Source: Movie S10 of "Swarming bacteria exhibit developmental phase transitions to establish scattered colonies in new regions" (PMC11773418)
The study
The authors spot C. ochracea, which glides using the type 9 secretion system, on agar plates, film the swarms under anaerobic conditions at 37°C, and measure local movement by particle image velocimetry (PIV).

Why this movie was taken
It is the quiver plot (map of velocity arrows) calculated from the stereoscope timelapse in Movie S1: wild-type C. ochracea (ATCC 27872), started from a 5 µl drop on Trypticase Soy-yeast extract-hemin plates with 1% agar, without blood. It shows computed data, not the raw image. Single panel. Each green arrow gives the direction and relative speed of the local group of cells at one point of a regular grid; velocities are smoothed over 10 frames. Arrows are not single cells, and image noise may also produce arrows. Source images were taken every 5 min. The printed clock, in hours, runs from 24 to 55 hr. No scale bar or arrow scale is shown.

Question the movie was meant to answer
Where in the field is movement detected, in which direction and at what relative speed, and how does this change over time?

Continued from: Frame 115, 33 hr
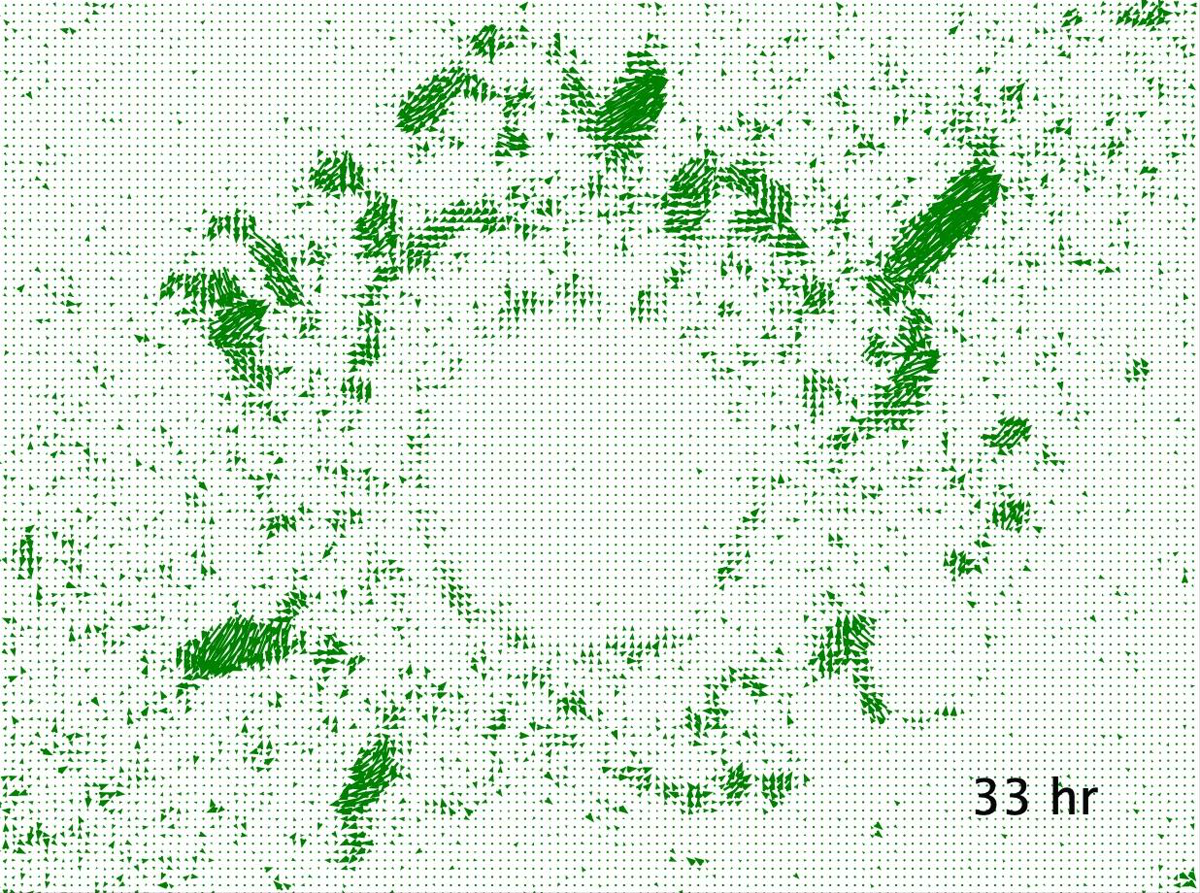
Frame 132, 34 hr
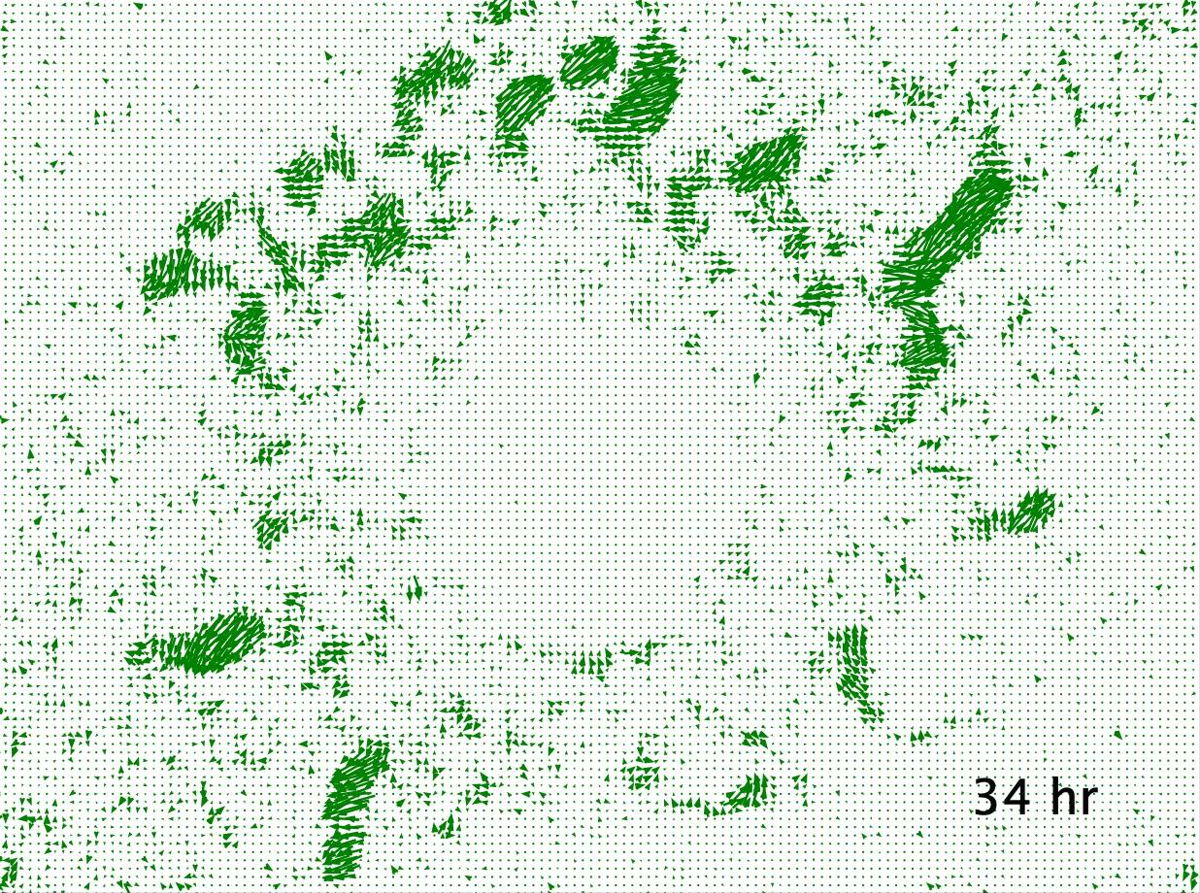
The swarm is putting out more separate strands, and most drift clockwise around the colony. Above the colony, two weak patches build steadily into dense groups, making a row of four. The raw images show a separate strand or strand tip beneath each, all shifting the same way, so this is a set of similar strands rather than one broken front. To their right, the arch splits: its outer part becomes compact and fast while the part nearer the colony weakens as the loop opens and its inner wall stops.

Both lower-left strands lengthen, the lower one by joining the patch beyond it. The upper-right strand hardly lengthens but keeps sweeping sideways at about 2% of the colony's diameter per hour. The curved band below it reaches its base, and in the raw images the two lines of cells now meet there.

The slower arcs around the upper half mostly fade as those loops come to rest. An inner patch at the upper left nevertheless widens with mixed headings; the raw images show a small ring nearby, so several strand edges may be moving in different directions there.

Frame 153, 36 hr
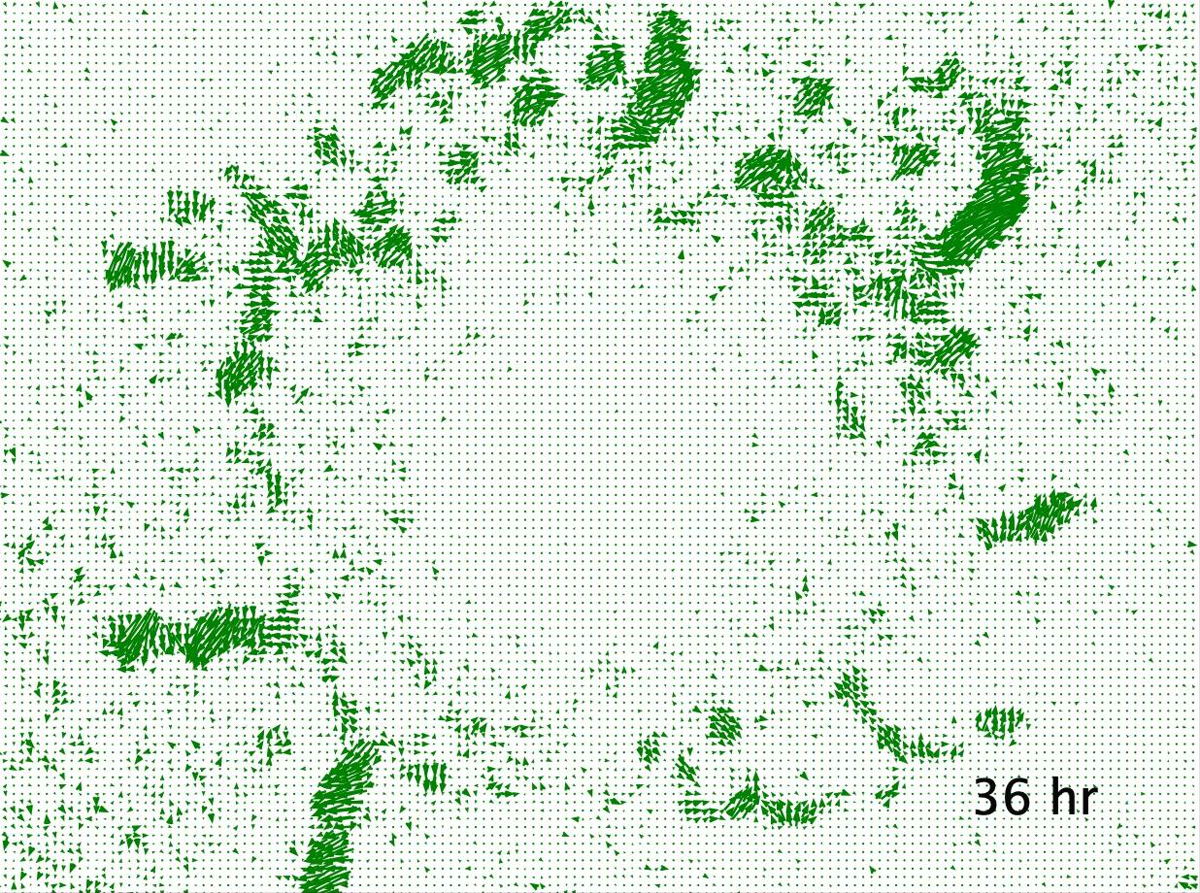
The swarm's largest strand is bending because its inner end stops while the rest keeps sweeping. The upper-right strand changes from a straight line to an outward-bulging crescent: its innermost part is now almost stationary, its middle slows, and its outer part still moves broadside at about 2% of the colony's diameter per hour. The inner part also thickens and brightens in the raw images, so cells probably pile up where they lose motion. A line anchored at one end and gliding at the other would bend this way. The curved band below breaks up again in the map: side branches grow from it in the raw images while the line itself slows.

Above the colony, the row of four becomes more, smaller groups, with new strands farther out. The right-flank strand and both lower-left strands lengthen outward.

At the lower right, motion passes from an upright band into a thin arc ending in a new outer patch, while a neighbouring bottom arc strengthens. The arc shifts outward and clockwise like the other strands, so cells there are moving again after the earlier fading.

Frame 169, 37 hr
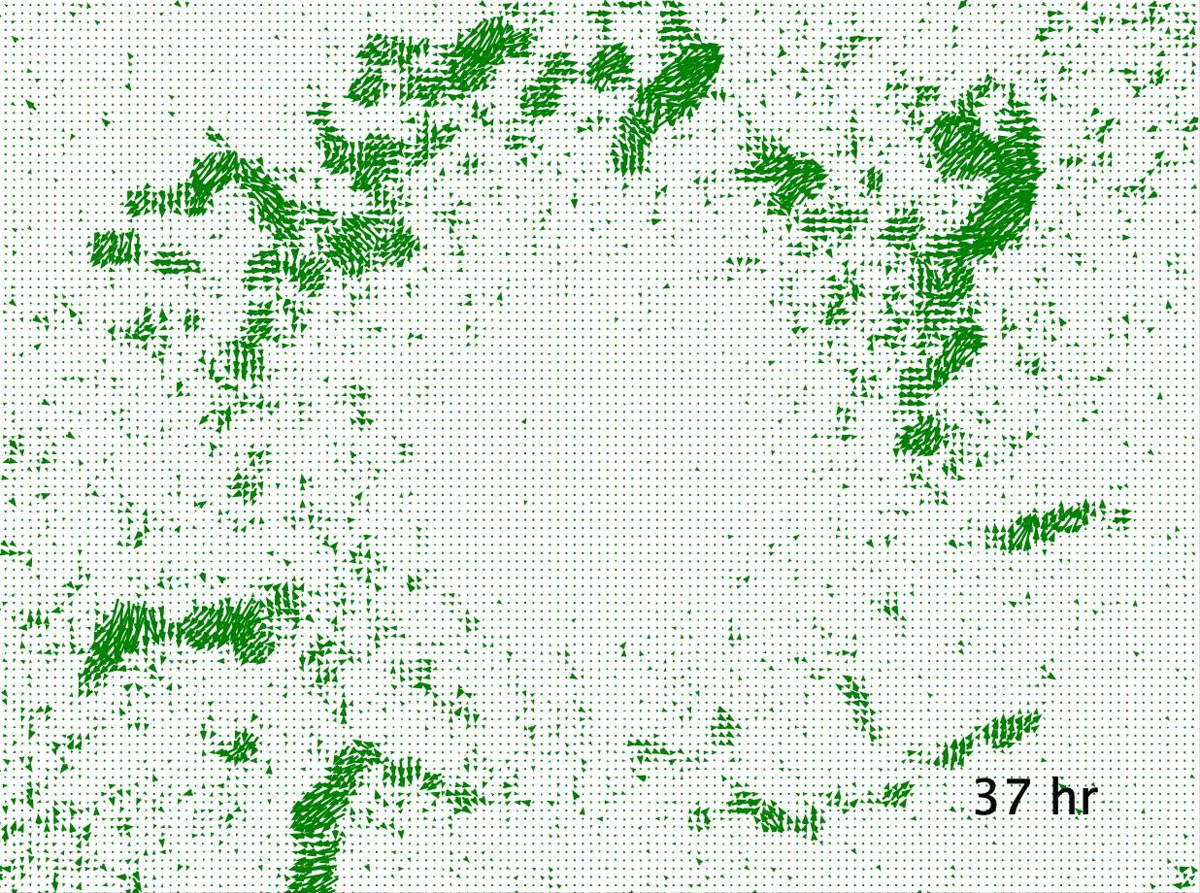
The upper-right strand continues to stop from its inner end outward. Its middle now barely moves, while its outer end still sweeps at about 2% of the colony's diameter per hour. Inside its curve, a weak patch strengthens and fuses with it in the map, closing a hook around a slower middle. The raw images show faint, thin pieces of strand there, one forming a bridge to the main strand, so a second line of cells is joining the first rather than the tip curling back.

Motion also recovers behind the strand: patches link into a chain from its base down the right flank, ending in a compact group that builds up and persists. Side branches of the older curved line lie there, so new cells leaving that line could explain the recovery as well as stalled cells restarting.

At the upper left, separate patches join into an arch while the band nearer the colony fades. Both lower-left strands shift outward, the upper one bending at its tip as its outer part sweeps clockwise. At the lower right, the outer patch lengthens into a band as the upright band and bottom arc weaken.

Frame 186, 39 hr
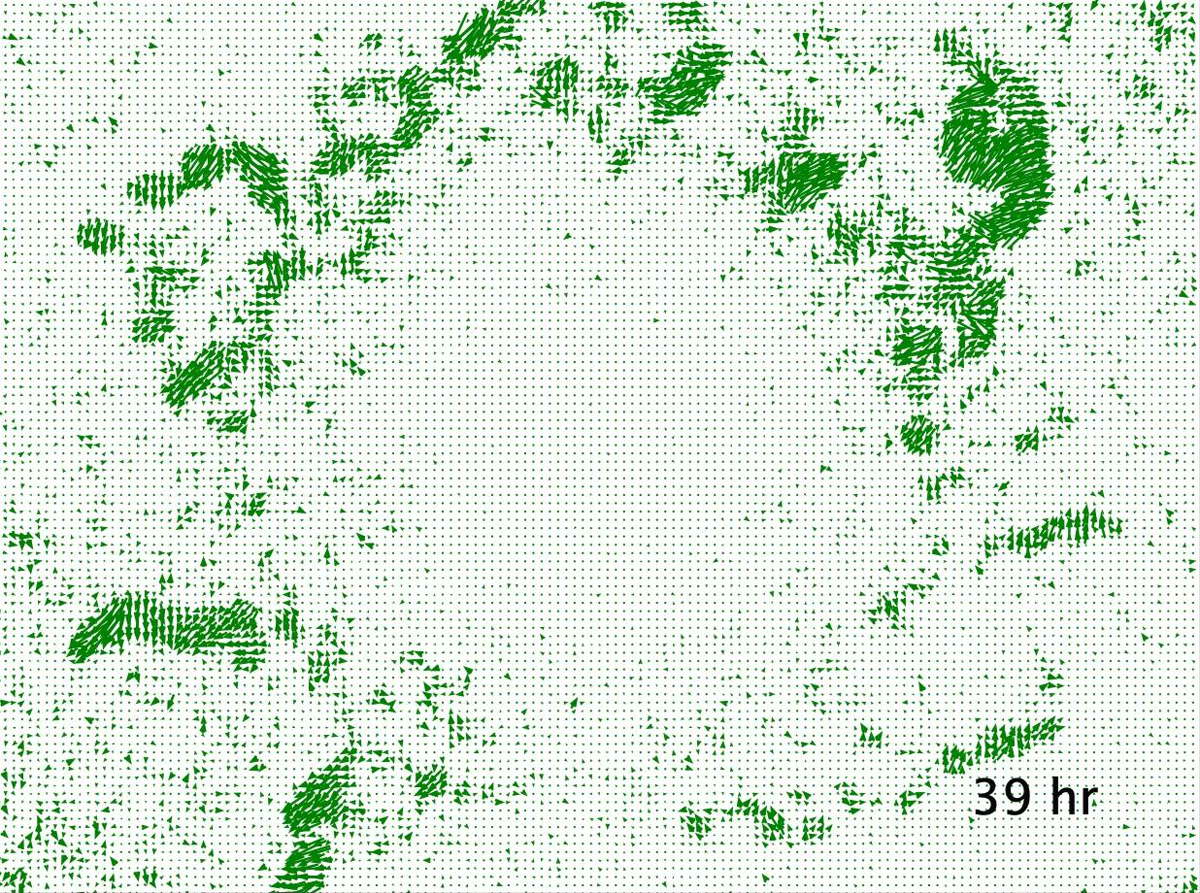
Cells are moving both on the upper-right strand and inside its curve, but the strand's broadside sweep has slowed sharply along most of its length. In the map the inner patch broadens until it meets the crescent and nearly fills the slower middle. In the raw images a thin inner strand moves toward the main one and a short bridge between them slides along, so separate lines of cells are converging, which accounts for their different arrow axes. The main strand's inner part keeps thickening without moving.

At the upper left, motion comes to outline a quiet patch. The arch's inner limb lengthens toward the colony as an arc on the left flank builds into a dense group, nearly closing a ring that then loosens. In the raw images the arch is an arc of cells shifting outward with little visible inside, so this is probably another loop opening over agar. The inner band beside it fades steadily.

The larger lower-left strand becomes one continuous band and sweeps outward and clockwise, whereas the strand below splits. Above the colony, the right-hand group loses its inner tail, and at the lower right the upright band fades, so activity still favours outer positions.

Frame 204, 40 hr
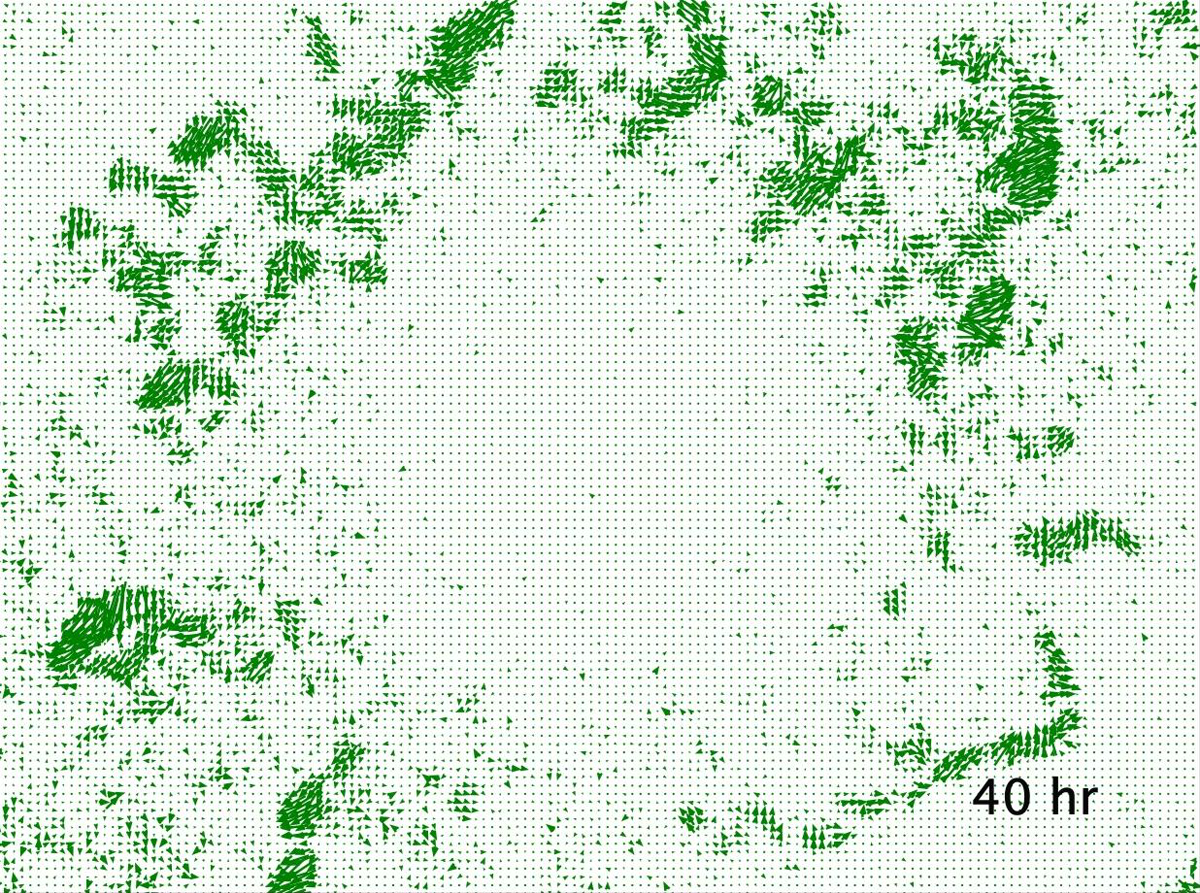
Cells in the upper-right group are again moving mainly on the main strand's outer, curved part. The inner patch shrinks and nearly disappears, while the raw images show the inner cells gathered into a small bright ring near the strand's tip, still separate from it. The strand's inner part has become a row of thick, stationary clumps. The chain at its base thins, but the group below it contracts into a dense outer patch that bulges outward.

The larger lower-left strand shows the same pattern: its inner tail breaks up into clumps that stay in place as its outer part broadens and sweeps outward, with a weaker arc developing along its lower edge. At the lower right, a second arc meets the first at a corner, enclosing a quiet interior; the main strand there moves outward and clockwise. Stopping from the inner end and thickening in place thus recur in separate strands, probably as cells crowd and stick behind a leading part that still meets fresh agar.

At the upper left, the arch breaks up as patches strengthen within the formerly quiet area. The raw images show small new strands there, so cells have entered it or begun to move.

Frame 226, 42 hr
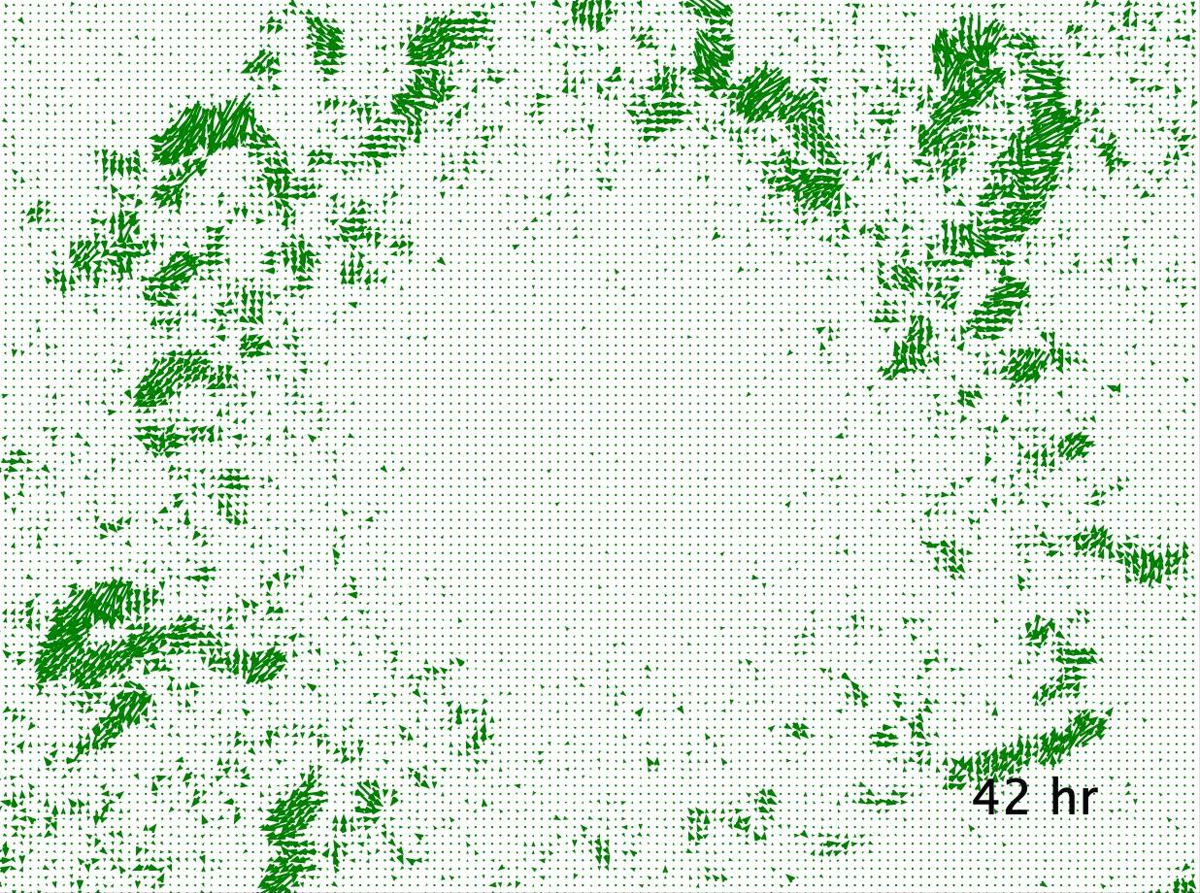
New strands and loops are forming inside the curves of older ones. In the upper-right group, the inner patch rebuilds near the tip of the main strand, where the raw images show a tight, bright ring of cells and a thin inner strand; the main strand is still moving on its outer curve, although its inner part has broken into clumps. The lower-left arc strengthens until motion nearly encircles a quiet middle. There the outer strand keeps sweeping outward while a second strand follows behind it and begins to curl, so the quiet middle is the gap between two lines of cells rather than a crowded core.

Such curling would follow if gliding cells keep turning the same way, but crowding at a slowing tip could also deflect them. The clockwise drift of moving groups is weaker than a few hours earlier.

The dense patch below the upper-right strand narrows and weakens. The right-flank arc shifts away from the colony as its inner end fades, and a new group builds outside the lower-left strand. At the lower right, the upright arc breaks up and the corner opens, while the remaining strand extends outward.

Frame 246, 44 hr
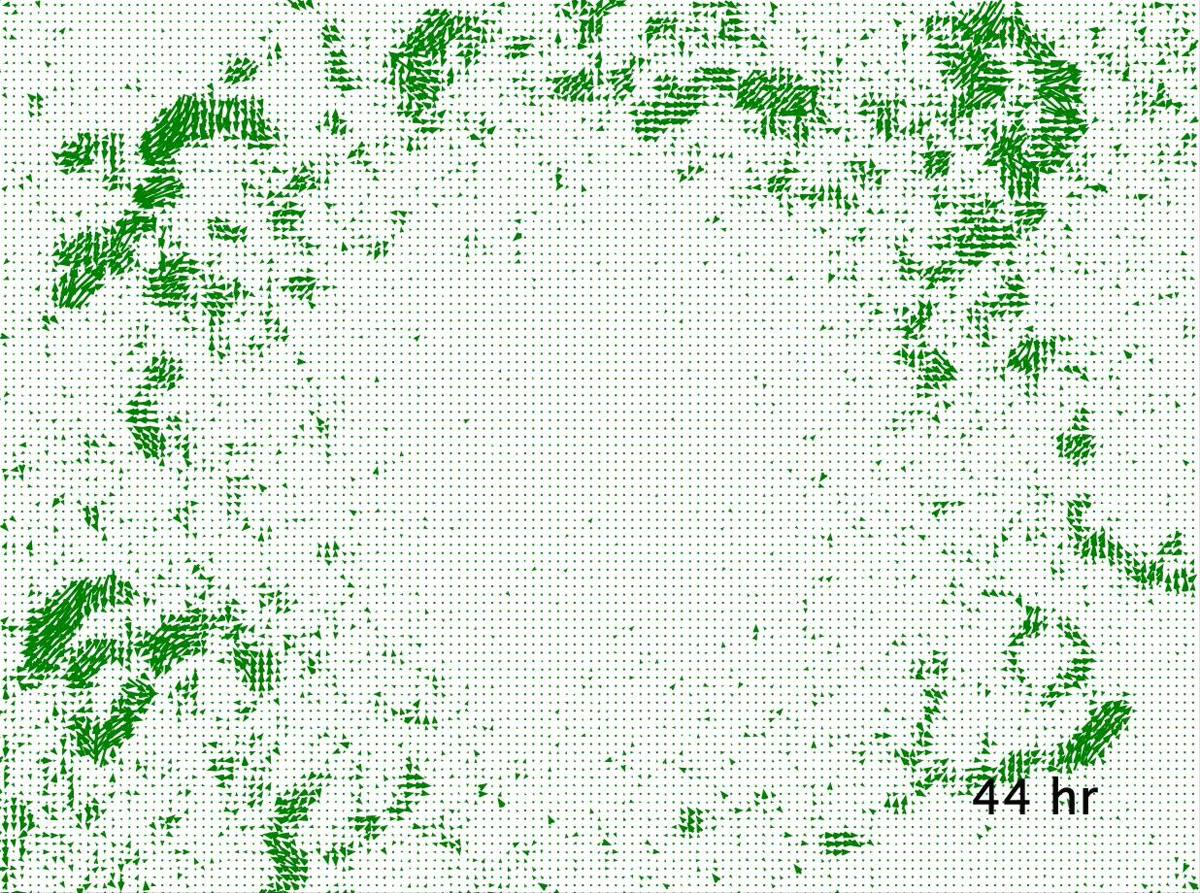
At the upper-left margin, cells are building new arcs beyond those that have slowed. A loose scatter of patches strengthens into a dense band reaching away from the colony, its inner end almost meeting the outer limb of the arch. In the raw images the arch is a line of cells moving outward, and small new arcs and a loop lie along the newer band. The arch's inner limb first lengthens, then fades.

Below it, two left-flank patches join into an outward-bulging crescent with fanned arrows, over a short curved strand that moves outward only slightly; the crescent thins within the hour as it slows.

The upper-right strand's base breaks into weaker patches while its outer curve keeps moving and the ring at its tip fills in to a bright clump. The lower-right strand likewise moves most at its outer end. Just inside it, weak patches close into a small ring around a still centre that persists. The raw images show a faint ring of cells there whose walls move outward, so it is a widening loop over agar; cells may also circulate along the wall unseen.

